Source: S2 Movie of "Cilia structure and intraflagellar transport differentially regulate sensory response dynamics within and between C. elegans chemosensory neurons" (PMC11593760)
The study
The authors disrupt IFT, the motor-driven transport that builds cilia, chronically or acutely in living C. elegans, and examine the shape, protein content and odour responses of sensory neuron endings, including those of the AWA olfactory neurons in the head.

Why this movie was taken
It is part of the description of the AWA sensory ending when IFT is lost. The animal is an osm-6(p811) mutant, lacking a component of the IFT-B complex; adults were anaesthetised for imaging. The greyscale signal is endogenously tagged EBP-2::split-GFP, a microtubule end-binding protein that labels growing microtubule plus ends. Single panel. The arrowhead marks branches at the periciliary membrane compartment (PCMC), the region at the cilium base; the distal end of the cilium is at the top. Captured at 4 frames per second (120 frames, so about 30 s), played back at 20 frames per second. No scale bar or clock is given.

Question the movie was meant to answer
Is EBP-2 present in the PCMC branches, and does the signal move there, and if so in which direction?

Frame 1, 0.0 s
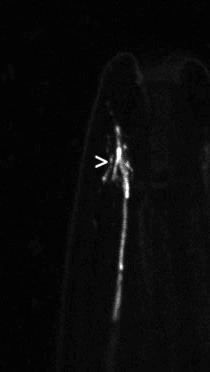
AWA is an olfactory neuron whose dendrite runs forward to the nose and ends in a sensory cilium. At the cilium base lies the PCMC, a membrane compartment where cargo from the dendrite is sorted before entering the cilium. Kinesin-driven IFT trains normally carry building material along the axoneme, and in wild type they support AWA's elaborately branched cilium. This osm-6 mutant lacks an IFT-B subunit, so assembly by this route is crippled. EBP-2 binds growing microtubule plus ends, so a moving comet would report both polymerisation and microtubule polarity. In other work, the ciliary base of C. elegans sensory neurons organises microtubules, sending plus ends back down the dendrite, while axonemal plus ends point distally.

Here the ending still holds EBP-2 despite the IFT defect. The protein is strong in the dendrite's last stretch and at the junction where the branches meet, and a thinner process continues toward the nose, breaking into faint spots. EBP-2 also occupies the PCMC branches: two angle back toward the cell body, one with a bright spot at its end, and shorter ones lie opposite. This suggests that the branches contain microtubules, but a still frame cannot separate growing ends from a diffuse EBP-2 pool or show direction.

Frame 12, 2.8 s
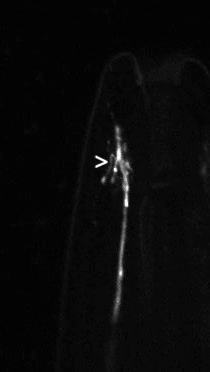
Microtubules are growing down the AWA dendrite, away from the ciliary base and toward the cell body, so this osm-6 ending still supports polymerisation. The bright EBP-2 front in the distal dendrite advances steadily away from the PCMC while the signal behind it thins and breaks into separate patches. A second spot farther down moves the same way, slightly more slowly, and the nose stays still, so the head has not simply shifted. This fits plus ends pointing toward the cell body, as reported for other ciliated C. elegans sensory neurons (PMC8190072); the strong distal stretch at the start was therefore at least partly comets rather than a static pool.

In the PCMC, a spot appears near the root of the inner branch by about 1.8 s and brightens, perhaps a plus end starting to grow into the branch. It has barely moved, so its direction is still open. EBP-2 at the outer branch's tip is already edging away from the base, at roughly a fifth of the dendritic front's rate, which could be a slowly growing end or the branch itself extending.

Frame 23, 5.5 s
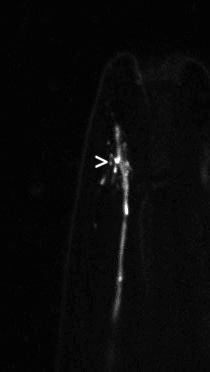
Plus ends keep growing toward the cell body: the bright dendritic EBP-2 front advances at a nearly constant pace, consistent with continuous polymerisation, and the spot farther down follows the same direction more slowly.

In the PCMC, EBP-2 that was spread along the main process at the branch junction gathers into a compact spot that shifts a short way toward the branch roots. Probably plus ends are emerging from this region, though redistribution of a local pool would look similar. The inner branch's bright spot stretches slightly but hardly advances, while the patch at its far end fades, as EBP-2 would when a microtubule there stops growing or shrinks, or when the end leaves focus.

The outer-branch spot keeps creeping away from the base, so slow outward growth is becoming likelier. Faint streaks and a separate weak spot lie beyond it, edging toward the cell body; this branch may therefore continue as a thin process past its apparent tip.

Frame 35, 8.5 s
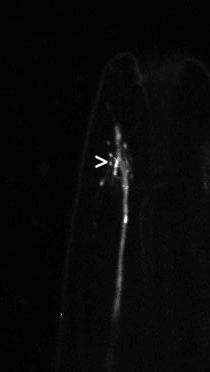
Plus ends now appear to grow from the branch junction into a PCMC branch, the clearest evidence so far of directed movement there. The compact EBP-2 spot at the junction lengthens steadily from about 7 s and extends toward the cell body, until it forms an almost continuous streak with the spot already in the inner branch. That older spot now advances too, at about a third of the dendritic rate, so the streak probably reflects a new end growing up behind a slow one, though EBP-2 spreading along existing microtubules could look similar. The outer-branch spot keeps creeping away from the base.

The faint process toward the nose shows one brief movement of its own. A weak EBP-2 spot runs toward the nose between about 7 and 8.5 s, until it merges with a spot farther out. That is the direction expected of axonemal plus ends, but the spot moves about twice as fast as the dendritic comets and is very dim, so carriage or diffusion is as likely as growth.

In the dendrite, the leading front keeps its pace while it becomes smaller. The spot farther down dims but its position keeps advancing, so that end is still growing with less EBP-2 on it or slightly out of focus. Several short branches around the junction hold small EBP-2 spots that brighten with little travel, so their polarity remains unresolved.

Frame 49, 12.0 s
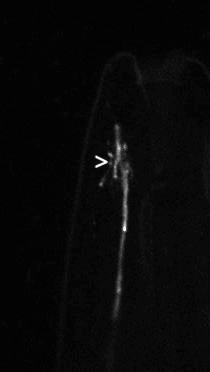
A microtubule plus end appears to grow into the inner PCMC branch, away from the ciliary base. The bright EBP-2 at the branch root shifts toward the branch tip until about 10.8 s, then dims sharply by 11.5 s. The spot ahead of it keeps creeping outward and remains after this fading, which supports the idea of a new end arriving behind a slower one. The dimming probably means that growth paused or ended, although loss of focus could contribute. The outer-branch spot moves outward only barely.

In the dendrite, the leading plus end still grows steadily toward the cell body, and its EBP-2 narrows to a compact spot. Farther down, the second spot sharpens and brightens as it moves on along the line it followed before, so the same end has probably been growing throughout.

A new arrival is under way above the branches. From about 9 s, diffuse EBP-2 slides from the nose side of the thick process down toward the branch roots, and by 11.5–12.0 s it concentrates just above them. New ends may therefore start nearer the nose than the branch junction, possibly at the true ciliary base, with the thick stretch being PCMC; no ciliary-base marker is present to confirm this.

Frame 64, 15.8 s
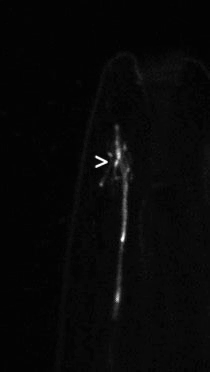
A new plus end grows down the thick process above the branches, toward the cell body and on to the root of the inner PCMC branch. The EBP-2 concentrated there at 12.0 s brightens into a compact streak and advances steadily until about 14.5 s, at almost the same rate as the leading dendritic comet. That match favours polymerisation over spreading of a local pool. By 15.0 s a second spot stands out ahead of it and reaches the branch root by 15.8 s, while the rear spot barely moves. One end may have outrun another, or a single one may have left EBP-2 behind. This repeats the 7–11 s sequence, and at about 15 s a further spot appears in the process nearer the nose, so new ends probably set out repeatedly from that side. The branch's old tip spot fades as it inches outward, as if growth there is ending, while the outer tip spot pauses.

In the dendrite, both plus ends grow toward the cell body without a break. The one farther down brightens and travels at roughly four-fifths of the leading front's rate.

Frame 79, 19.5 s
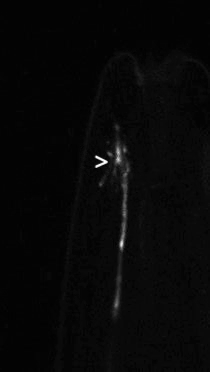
Another plus end grows down the thick process toward the branch junction while the one that entered the inner PCMC branch seems to stop. The EBP-2 spot that appeared nearer the nose at about 15 s advances steadily toward the cell body, nearly as fast as the earlier dendritic comets, and closes on the patch above the branch roots. In the inner branch, the spot at the root edges toward the branch tip until about 17.0 s, then stretches into a faint streak and is nearly gone by 19.0 s. EBP-2 leaves a microtubule when polymerisation stops, so a pause or catastrophe would explain this. The whole signal dims somewhat, so bleaching or focus may contribute, but EBP-2 just above the root stays bright, and its lower edge shifts a short way toward the cell body by 19.5 s. This looks like a third round. The outer tip spot hardly moves.

In the dendrite, the leading plus end slows, clearly so after about 18 s. The one farther down keeps its pace until about 18.5 s, then also slows and dims. Both ends slow within about a second, which could be a change shared along the dendrite or coincidence.

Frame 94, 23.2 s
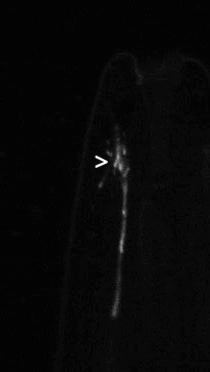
The third round of growth at the branch junction now looks real. The compact EBP-2 spot above the branch roots moves steadily toward the cell body until about 21 s, then divides, just as the next spot coming down the process reaches the junction behind it. One part enters the inner branch root and advances only slowly. The other angles toward the top of the dendrite at close to the rate of a dendritic comet, and by 23.2 s the two form a short fork. Probably at least two plus ends reached the junction and followed different paths, so one source may supply both PCMC branches and dendrite, though EBP-2 spreading along a microtubule could look similar.

In the dendrite, the leading end slows to a near stall and dims, as expected if polymerisation is waning. A new EBP-2 spot brightens midway between it and the PCMC from 20.8 s but stays in place, so it is more likely a paused end or a local accumulation than a travelling comet. The end farther down, after its brief slowing, picks up its earlier speed toward the cell body, so the leading end's stall is not shared by the whole dendrite. The outer branch's tip spot edges outward again, very slowly.

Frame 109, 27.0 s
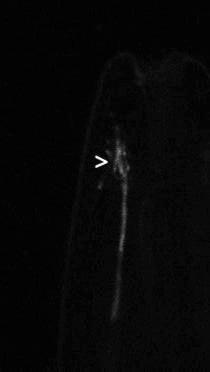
Growth at the branch junction and in the dendrite now seems to be slowing, and only a faint new round follows. The part of the fork angled toward the dendrite keeps its compact EBP-2 spot, almost in place, until about 25.0 s. It then loses brightness and stretches into a streak that reaches the top of the dendrite by 25.8–26.5 s. A plus end may have crossed into the dendrite, but no distinct comet emerges there, so EBP-2 spreading or leaving a stalled end is equally possible. The inner-branch part also becomes a thin, faint streak without advancing, as after the earlier rounds. Higher in the thick process, a weak spot has been drifting toward the cell body since about 24 s, at roughly half the earlier comet rate, perhaps another end setting out.

In the dendrite, the once-leading end has stalled and fades in place, as does the spot midway to the PCMC, which supports a paused end or local accumulation. The farthest end moves on toward the cell body until about 25 s, then blurs out where the dendrite leaves the focal plane, so its fading says nothing about its growth. The whole neuron dims, probably mostly by bleaching because the surrounding tissue dims too. The outer-branch tip spot inches farther outward as it fades.

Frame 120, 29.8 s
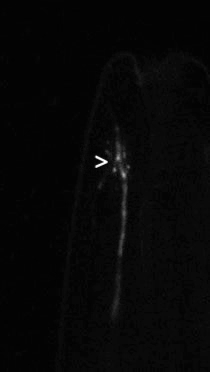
Plus ends near the branch junction become active again, so the slowdown was temporary. The streak at the top of the dendrite compacts and brightens from about 28.0 s, then edges steadily toward the cell body. This makes it likelier that a plus end is passing from the PCMC into the dendrite. In the thick process, the faint spot already drifting toward the cell body speeds up somewhat and brightens above the branch roots from 28.8 s, as another round reaches the junction.

In the inner branch, the faint streak gives way by 27.5 s to a bright spot partway along the branch, near where the first spot appeared at 1.8 s, and it then hardly moves. No comet is seen travelling to it, so it may be a paused end or a favoured binding site. The outer-branch spot fades at its farthest position yet.

The dendritic end I called stalled creeps toward the cell body again, so it had only paused; the spot midway to the PCMC stays put.

Overall, EBP-2 is present in the PCMC branches of this osm-6 ending. Readable movement runs from the branch junction toward the inner branch tip, over short distances, and the outer branch's tip spot has crept outward; polarity in the smaller branches is unresolved.

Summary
EBP-2 marks growing microtubule plus ends in AWA's ending. In this osm-6 animal, which lacks an IFT-B component, polymerisation continues, so it does not require intact IFT. In the dendrite, a bright front just behind the PCMC at 0 s advances at a nearly constant rate until about 15 s. It then slows, almost stalls by 23–27 s, and creeps on at the end. A second end farther down moves the same way at about three-quarters of that rate. It is one continuous run with a brief slowing at 18.5–20 s, and it blurs where the dendrite leaves focus after about 25 s. Plus ends in the dendrite therefore point toward the cell body.

In the thick process between the branches and the nose, EBP-2 also runs toward the cell body, in successive rounds (about 9–14.5, 15–22 and 24–30 s). The brightest moves as fast as the leading dendritic comet. At the branch junction, EBP-2 extends into the inner branch (about 7–11, 15–17 and 21–23 s), and the last round forks toward the dendrite. The source may thus lie nearer the nose than the branches. This would fit a ciliary base with a long PCMC behind it, and other work places a microtubule-organising centre at that base (PMC8190072). Overall dimming is probably mostly bleaching.

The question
The movie answers it partly. EBP-2 is clearly present in the PCMC branches from 0 s onward. It also moves there: in the inner branch, EBP-2 travels from the junction toward the branch tip, away from the cilium (7–11 s and 15–17 s), which suggests plus ends point outward. These runs are short and slower than dendritic comets, so spreading of EBP-2 along existing microtubules could resemble them. The outer tip spot also moves outward, slowly until about 9 s, hardly at all from 12 to 19 s, then slightly again. Small spots in shorter branches shift a little, too little to assign polarity. I saw no clear return movement toward the base in the two main branches.

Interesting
1. Rounds of growth recur in the thick process roughly every 8–10 s, so a nucleation site on its nose side may survive loss of IFT-B. Confidence is moderate, from one cell. Kymographs from many animals, with γ-tubulin or a transition-zone marker co-labelled, and acute γ-tubulin depletion, would test this.

2. The outer tip moves outward at about a quarter of the dendritic rate in the first 8 s, then in smaller steps. It could be slow polymerisation, microtubule sliding, or the branch itself extending. Confidence is high for the movement and low for the cause. Imaging EBP-2 with a membrane marker, and photobleaching labelled tubulin to leave fixed marks, would separate these.

3. The faint process toward the nose shows only one readable movement, a dim spot running noseward at about 7–8.5 s, while growth toward the cell body is obvious. Without IFT, axonemal growth may be rare, or its EBP-2 may mostly sit on non-growing microtubules. Confidence is low, because the signal is faint and fades. Comparing wild type with acutely IFT-depleted adults, and measuring EBP-2 recovery after bleaching, would help.

